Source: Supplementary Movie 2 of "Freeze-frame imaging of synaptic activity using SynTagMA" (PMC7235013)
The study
The authors build SynTagMA, a calcium-dependent fluorescent marker that violet light converts from green to red, and test it in cultured neurons, hippocampal slices and living mice.

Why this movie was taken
It is a companion recording with an ordinary calcium sensor, not SynTagMA, made to compare neuronal activity in conditions used for the in vivo work. Neurons in hippocampal area CA1 of an adult C57BL/6J mouse express GCaMP6f (AAV, synapsin promoter; cytoplasmic, excluded from the nucleus, brighter when calcium rises). They are imaged by two-photon microscopy (980 nm) through a chronic window in a head-fixed animal. Three panels, labelled left to right: Awake, Isoflurane, KetaXyl (ketamine/xylazine anaesthesia). All show the same animal and CA1 area, recorded on different days, so the panels are not simultaneous. Intensity appears in false colour, apparently dark blue (low) through purple to orange-yellow (high); no colour key is given. The methods give single planes at 30 Hz; the movie's playback speed, duration, clock and scale are not stated. Many frames are duplicates.

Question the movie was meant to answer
How does calcium activity of CA1 neurons compare between the awake state and each of the two anaesthetics?

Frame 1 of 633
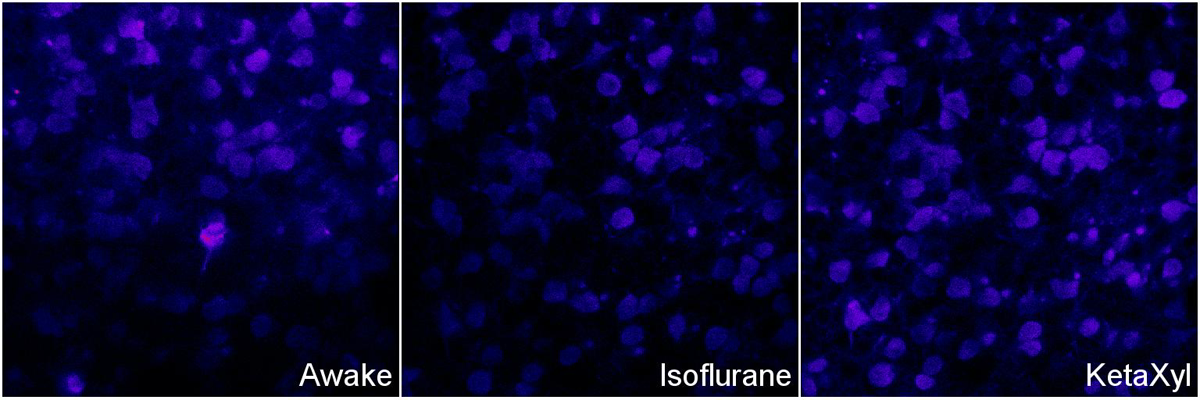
These are neurons of hippocampal CA1 in a living mouse, mostly pyramidal cells by expectation, although the synapsin promoter also labels interneurons. When such a neuron fires, voltage-gated channels admit calcium, which binds cytoplasmic GCaMP6f and brightens it; pumps and exchangers then clear the calcium, and the signal decays over a few hundred milliseconds. Awake CA1 cells normally fire sparsely, often in short bursts. The experiment asks how two anaesthetics change this: isoflurane strengthens GABA-A inhibition, opens potassium leak channels and reduces glutamate release, whereas ketamine blocks NMDA receptors and xylazine activates α2-adrenergic receptors.

At this instant, most somata in all three states sit at low, fairly even GCaMP6f signal, and a few show the dim centre of a sensor-free nucleus. In the awake animal, one neuron stands out, its soma and a thin process, probably a proximal dendrite or axon, much brighter than its neighbours. It has probably just fired, though strong expression could look the same until we see the signal fall. Under isoflurane the cells are dim; under ketamine/xylazine more somata are moderately bright, but none matches that awake cell. Resting brightness also depends on focus, expression and recording day, so only changes over time will reveal activity.

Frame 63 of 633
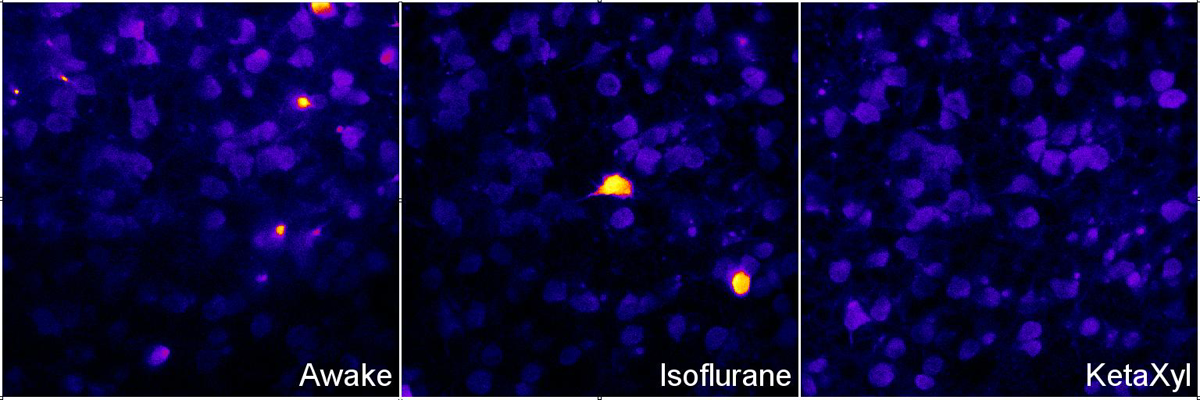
CA1 neurons are firing in turn in the awake animal, and isoflurane has not silenced them. The awake cell noted earlier has returned to baseline, which confirms a calcium transient rather than strong expression. As it decays, an upper soma flares, then a neuron in the central cluster, then others, mostly a different cell each time. This fits sparse, asynchronous bursting. Small bright spots, probably dendrites cut in cross-section, also light up, and one brightens, dims and brightens again.

Under isoflurane, several neurons produce transients. One soma brightens, partly fades and brightens again, suggesting renewed spiking before calcium was cleared. A larger cell and its process then brighten progressively, probably as spikes add calcium faster than it is extruded. The drug's inhibitory actions evidently leave some cells able to burst.

Under ketamine/xylazine, no soma shows a clear transient despite many moderately bright cells, so that resting signal does not indicate firing. One small spot, probably a neurite, flickers briefly, so calcium can still enter somewhere. Calcium responses are strongly reduced, but spiking need not be: in other CA1 recordings, ketamine/xylazine weakened calcium transients more than firing rate, perhaps by blocking NMDA receptors and burst firing (PMC8016109).

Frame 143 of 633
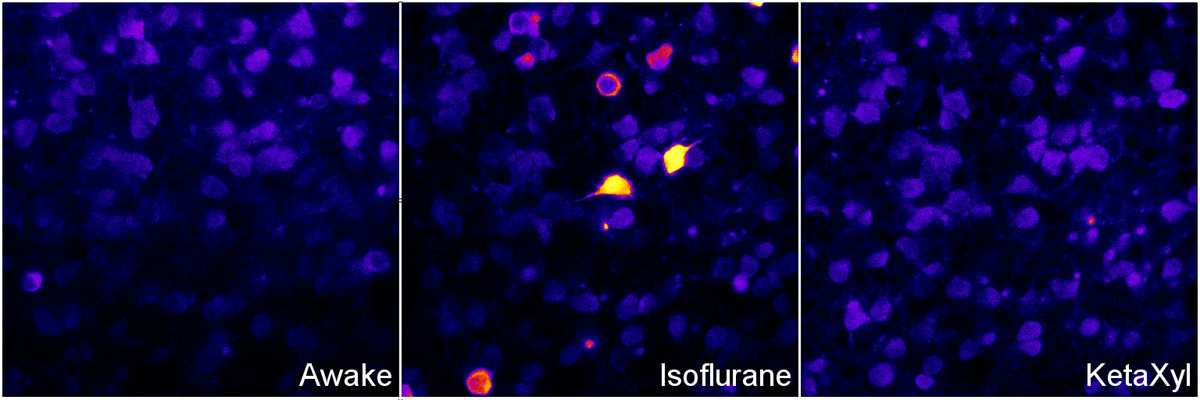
Under isoflurane, CA1 neurons move from scattered single-cell transients to firing together. The large cell noted earlier falls to baseline, stays quiet, then flares again as at least five other somata brighten at about the same time, including one whose ring of GCaMP6f surrounds its nucleus. A neighbour with two processes had started slightly earlier. Shared excitatory input or a brief lapse in inhibition could drive them, perhaps the active phase of burst suppression, which isoflurane causes in other recordings, but independent bursts can also overlap by chance. A single episode cannot establish a rhythm. Another soma stays bright for much of the interval before fading, suggesting prolonged firing or slow calcium clearance.

In the awake animal, several somata and a branched process are also active together midway, about as many cells as in the isoflurane episode, then decay as others light up, leaving the field almost quiet. Awake firing is therefore not purely one cell at a time.

Under ketamine/xylazine, one soma does respond. A spindle-shaped cell at the edge of the central cluster flares together with thin processes at both ends, and is mostly dim again within about four frames, so the drug has not abolished somatic calcium transients. A small spot flickers before this and again, more strongly, at the end, possibly calcium entry in a neurite; the other somata remain steady.

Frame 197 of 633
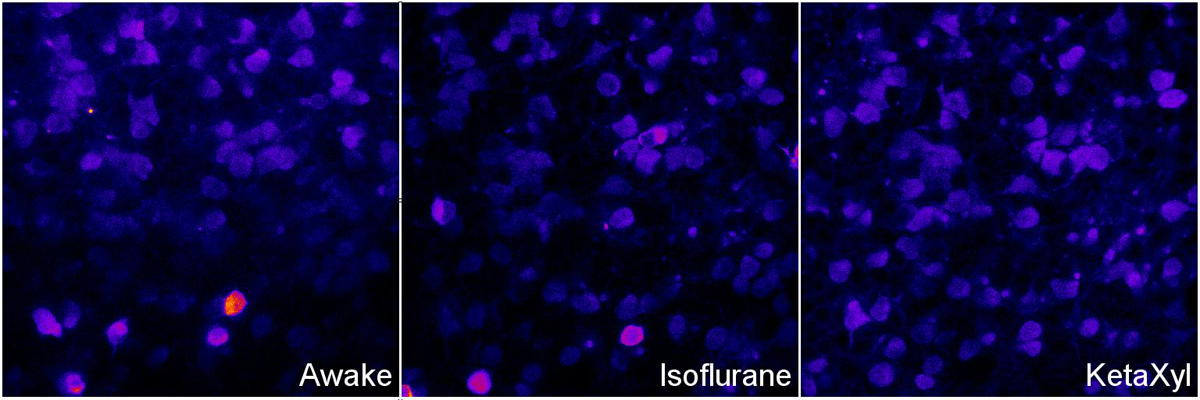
Under isoflurane, the joint episode ends and part of the group fires again, in a staggered order. Both brightest neurons decay to near baseline as calcium is cleared, while an elongated central neuron brightens by itself. The soma near the lower edge and a newly active ringed neuron then flare, and shortly afterwards one of the two bright neurons fires a second, weaker time with a cell at the upper edge; its former partner and the cell with the clear nuclear ring stay quiet. The partial overlap could mean recurring shared drive that reaches a changing subset of cells, but the spread of onsets would also fit cells bursting independently. Fine branched processes light up briefly afterwards, then other somata.

The awake field stays nearly silent, with only isolated weak signals, until several scattered somata brighten together. As these fade, one of them brightens again and at least three others join, so recruitment is staggered. A sharp-wave ripple or a change in behaviour could trigger this, but neither was recorded here.

Under ketamine/xylazine, the small spot has faded, consistent with a brief neurite transient, and the somata remain steady.

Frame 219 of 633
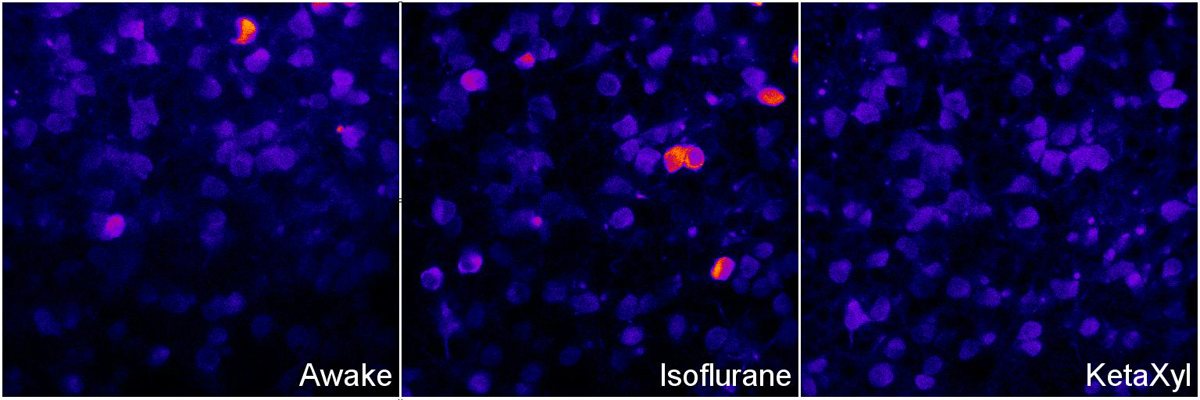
Awake and isoflurane-treated CA1 neurons both hand activity on to new cells, in small staggered groups. In the awake animal, the earlier group decays while a soma near the upper edge and one of two touching somata flare quickly, then fade more slowly. This fits rapid calcium entry during a burst followed by slower extrusion and GCaMP6f unbinding. The touching neighbour brightens only weakly, perhaps from a few spikes or out-of-focus light. A fainter cell with a process follows.

Under isoflurane, two widely separated somata rise almost together. As they begin to decay, two adjoining neurons and a distant third flare. Clear rings around dark nuclei in the adjoining pair suggest that both fired, rather than one lighting the other. Separated cells rising together again suggest shared drive, but the successive groups argue against a single network-wide burst. Weaker signals then appear elsewhere.

Under ketamine/xylazine, the somata stay steady. A small spot at the margin of one soma lights up for a frame or two, and the recurrent spot noted earlier flickers again near the end. Calcium therefore still enters small, probably neuritic structures while large somatic transients are missing.

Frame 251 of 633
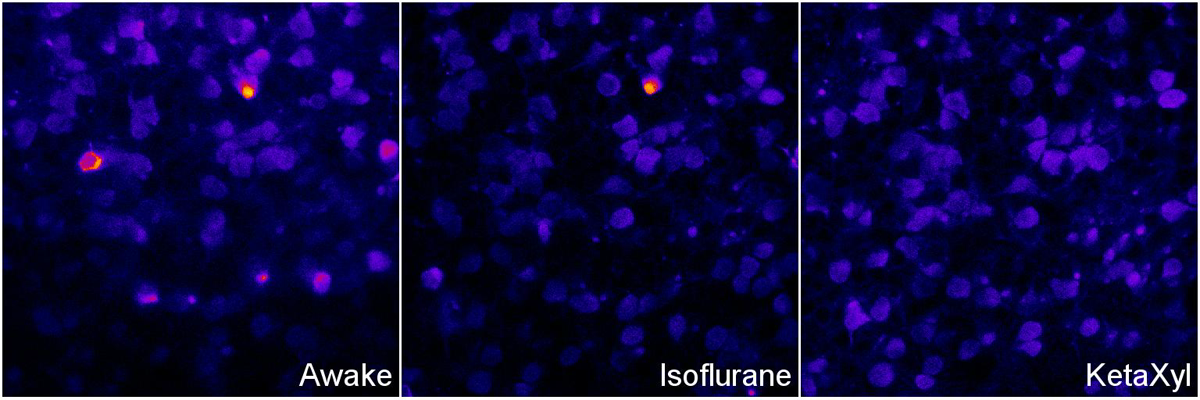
Awake CA1 neurons become more active as a group, while isoflurane-treated cells drop from group firing to near quiet. In the awake animal, a soma near the right edge begins to brighten first. A ringed neighbour with a process then flares. Near the upper edge, the crescent-shaped soma is still clearing calcium when the cell pressed against it lights up, brightest at one tip, so activity passes to a neighbour rather than returning to the same cell. The edge cells fade gradually, whereas a soma with a fine process lights up only briefly, probably from fewer spikes. Several scattered somata and small spots then brighten almost together, suggesting shared drive.

Under isoflurane, the previous group decays, fine branches flicker near the lower edge, and the field goes almost silent before one soma flares and stays bright, probably from sustained spiking. This alternation could reflect intermittent drive, but its irregular timing does not establish burst suppression. A cell at nearly the same place among matching neighbours is also active in the awake animal, so it is probably the same neuron, able to burst in both states.

Under ketamine/xylazine, no soma shows a clear transient.

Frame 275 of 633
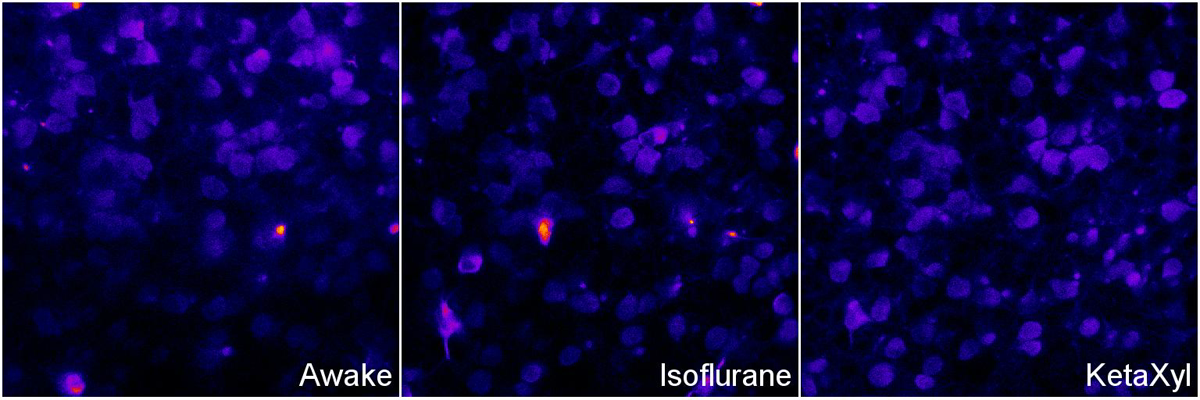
Awake and isoflurane-treated CA1 neurons both pass through a lull and then fire again in scattered groups. In the awake animal, the previous group decays while a small bright spot near the lower edge, set in a diffuse glow, brightens and slowly fades. It is probably a process in focus beside its out-of-focus soma. Little else fires until widely separated somata and small neurite-like spots light up almost together, again suggesting shared input.

Under isoflurane, the sustained soma gradually clears its calcium. The elongated central neuron flares briefly and fades, and a few others give weak, short transients. The central neuron then flares more strongly as a ringed cell, a cell with a descending process and several spots join it. This second, larger response probably reflects more spikes, and its company again hints at intermittent shared drive.

Under ketamine/xylazine, somata stay steady. A cell of matching shape and position to the one with the descending process is moderately bright but unchanging there. If it is the same neuron, it can burst under isoflurane, so its lack of a calcium transient here probably reflects the anaesthetic state rather than an inability to respond.

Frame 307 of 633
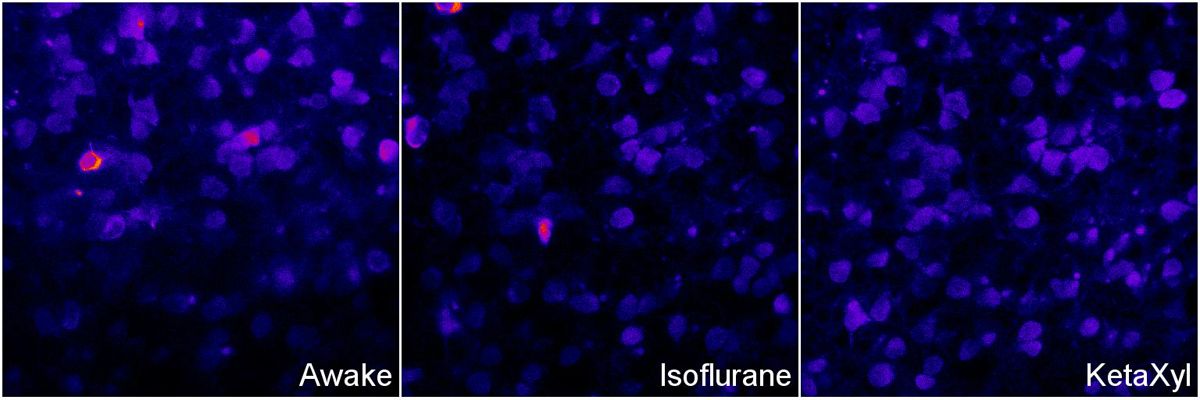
Isoflurane-treated CA1 neurons complete their joint episode and fall back toward quiet, while awake neurons fire more in turn. Under isoflurane, the cell with the descending process flares together with two strongly ringed somata and weaker ringed cells. The ringed somata begin dimming first, whereas that cell stays bright longer, probably because it fired more spikes or clears calcium more slowly. A few latecomers light up before most of the group returns near baseline. The elongated central neuron then brightens again almost alone from a partly decayed level, suggesting renewed spiking that does not need the group's shared drive. Other somata near the field's edges fire as it fades.

In the awake animal, a soma near the upper edge flares and fades gradually; scattered cells and neurites, then cells in the central cluster and at the right edge, and finally a ringed neuron follow. This looks less synchronized than the isoflurane episode, though earlier awake groups overlapped too.

Under ketamine/xylazine, somata again show no clear transient.

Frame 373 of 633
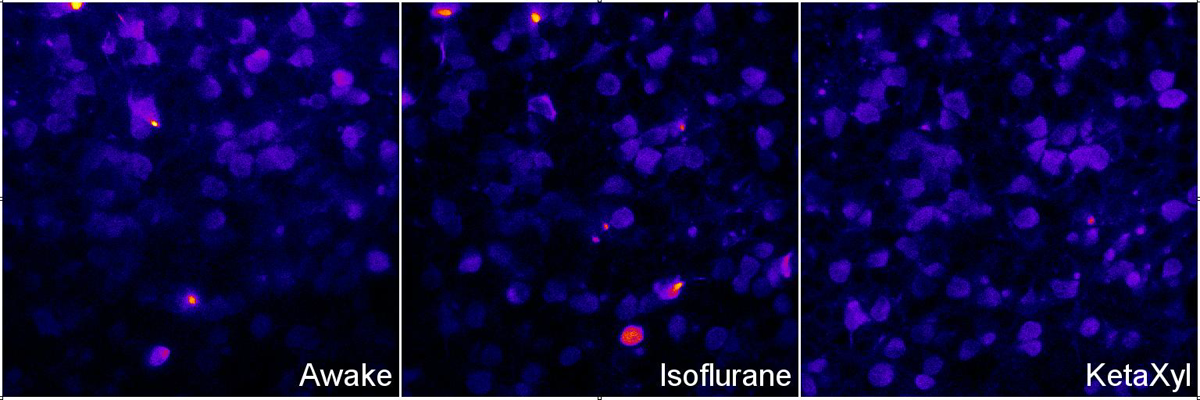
CA1 neurons awake and under isoflurane keep firing in staggered groups, with some cells active repeatedly. In the awake animal, a ringed neuron builds to a strong transient and a soma near the upper right flares very brightly. The ringed neuron decays as its touching neighbour, marked by its own dark nucleus and thin process, lights up; the separate timing shows two active cells rather than light spilling from one. The upper-right soma fades more slowly, probably because it fired more spikes. A small spot, probably a neurite, then brightens, dims and brightens again while nearby somata stay dark.

Under isoflurane, near quiet gives way to several scattered somata, again suggesting shared drive. As they fade, a lower soma flares, then twice partly decays and brightens again; another cell fires twice, largely alone the second time. Continued activity in single cells and neurites makes this episode less sharply bounded than strict burst suppression would predict.

Under ketamine/xylazine, the recurrent small spot gives one of its strongest flares midway, with a faint halo around it, and a weaker one at the end, when a short process elsewhere also lights up. The halo suggests a process whose parent cell lies out of focus. Somatic transients are absent in this stretch.

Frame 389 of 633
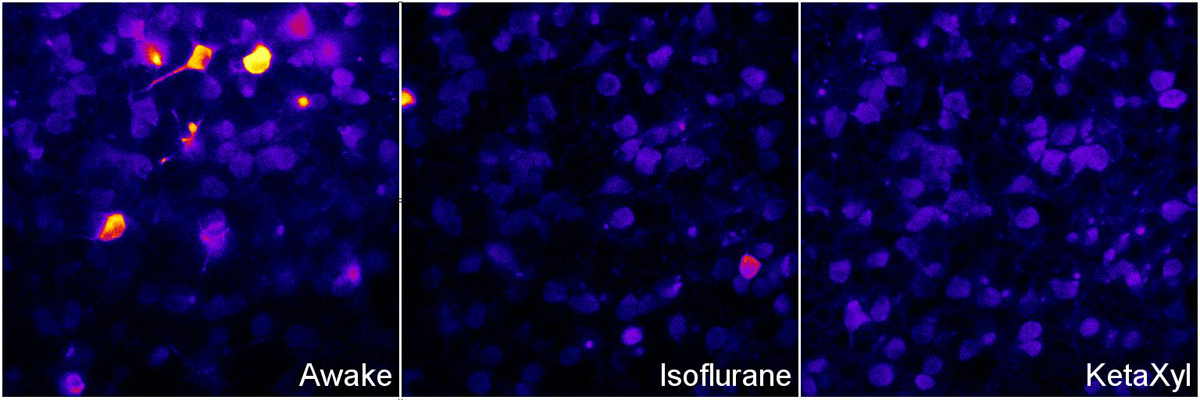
Awake CA1 neurons build from near quiet into one of their strongest joint episodes so far, while isoflurane-treated cells fall back toward quiet. In the awake animal, earlier spots decay and a few neurite-like spots light up first. A soma near the upper edge then flares as a ring around its nucleus, along with one at mid-left. Both keep brightening as a neighbour with a long process, a branched neurite and a spiny-looking cell below the central cluster join. Thirteen separate elements switch on within about ten frames, more than independently timed cells would be expected to produce, so this staggered build-up suggests shared excitatory drive reaching cells at different times, with continued spiking adding calcium. The first soma's nucleus now looks filled, probably from display saturation and out-of-focus cytoplasm rather than GCaMP6f entering it.

Under isoflurane, the previous group clears its calcium gradually. A ringed soma near the right edge flares and already dims, while a cell at the opposite edge stays bright, so single-cell firing outlasts the group.

Under ketamine/xylazine, the small spot fades quickly, consistent with a brief neurite transient. One soma-sized element below a group of cells then brightens weakly along its margin and fades within a few frames, probably from very few spikes or a weakened calcium response.

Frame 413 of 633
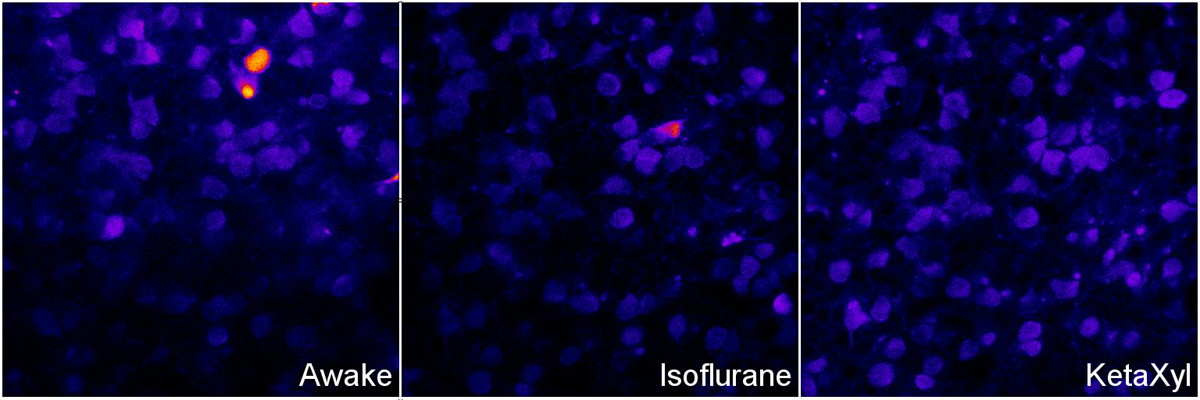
The awake CA1 group stops firing and clears its calcium, fastest in thin processes. The branched neurite and the long process fade well before the somata, as expected because a thin neurite has more membrane, and so more pumps and exchangers, for its volume. The brightest soma decays last, probably because it fired most, though display saturation hides its early decline. No other strong transient appears until a small soma or dendrite just below it lights up abruptly, along with structures at the field's upper and right edges, so activity restarts in different elements.

Under isoflurane, a spindle-shaped neuron with a thin process at each end, at the edge of the central cluster, flares with a cell near the right edge, returns near baseline, then flares again with a different soma and a fine process. It had also fired with the scattered group in the previous long stretch, so it bursts repeatedly with changing partners. It matches in shape and position the soma that responded under ketamine/xylazine. The isoflurane transients reach two to three times the displayed height and take about four to six frames to halve, against two or less there, so the same neuron probably takes in far less calcium under ketamine/xylazine.

Under ketamine/xylazine, the recurrent small spot and, faintly, this same spindle-shaped soma brighten briefly; other somata remain steady.

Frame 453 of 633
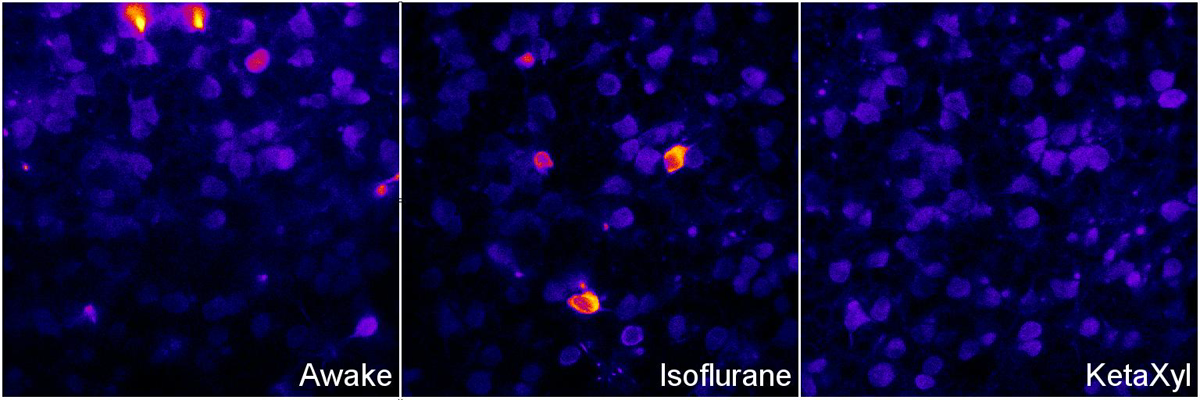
CA1 neurons under isoflurane fire as successive groups with a lull before the last, while awake neurons overlap their activity more continuously. Under isoflurane, scattered somata and fine lower processes light up; as they fade, a ringed neuron of the central cluster follows with several neurite-like spots and a soma near the right, before the field almost empties. Four well-separated somata then flare over a few frames. One had brightened only weakly in the first group beside a strongly active neighbour; now it is strong, with a darker nucleus, while that neighbour stays dim. Shared drive may recur, with each cell's own inputs and excitability setting who spikes, though a few groups still establish no rhythm and could partly be chance overlap.

In the awake animal, the bright upper soma, which had been decaying, surges again while the small structure below it fades, so renewed spiking adds calcium in one but not the other. A ringed neuron in the central cluster follows; as both decay slowly, two cells at the upper edge flare together.

Under ketamine/xylazine, a short process lights up faintly for a single frame; somata remain steady, further supporting suppressed somatic calcium transients.

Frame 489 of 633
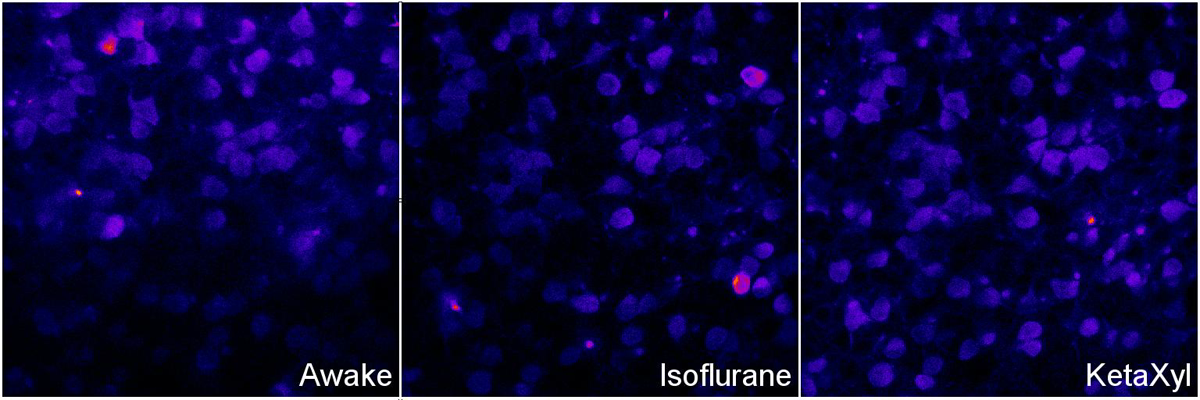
CA1 neurons under isoflurane again fall from joint firing to near quiet before a new set fires, while awake neurons pass activity on with little pause. Under isoflurane, the four co-active somata clear their calcium at different rates, the lower one last. Only an edge soma, a small spot and then a weakly brightening soma next to it interrupt the lull. Two widely separated somata and a few neurite-like spots then light up almost together, a different set from before, which again suggests shared drive recruiting changing subsets.

In the awake animal, the upper-edge pair stays bright and then decays as three other somata flare in staggered order. A bright spot also appears within a diffuse glow, probably a process in focus beside its out-of-focus soma. The spot fades before the glow, consistent with faster calcium clearance in thin processes.

Under ketamine/xylazine, the recurrent small spot flickers early in the stretch and again at the end, with a faint flicker in another spot between; its repeated, isolated flares fit a neurite of an active cell outside the plane. Somata remain steady, so no somatic burst is detected here.

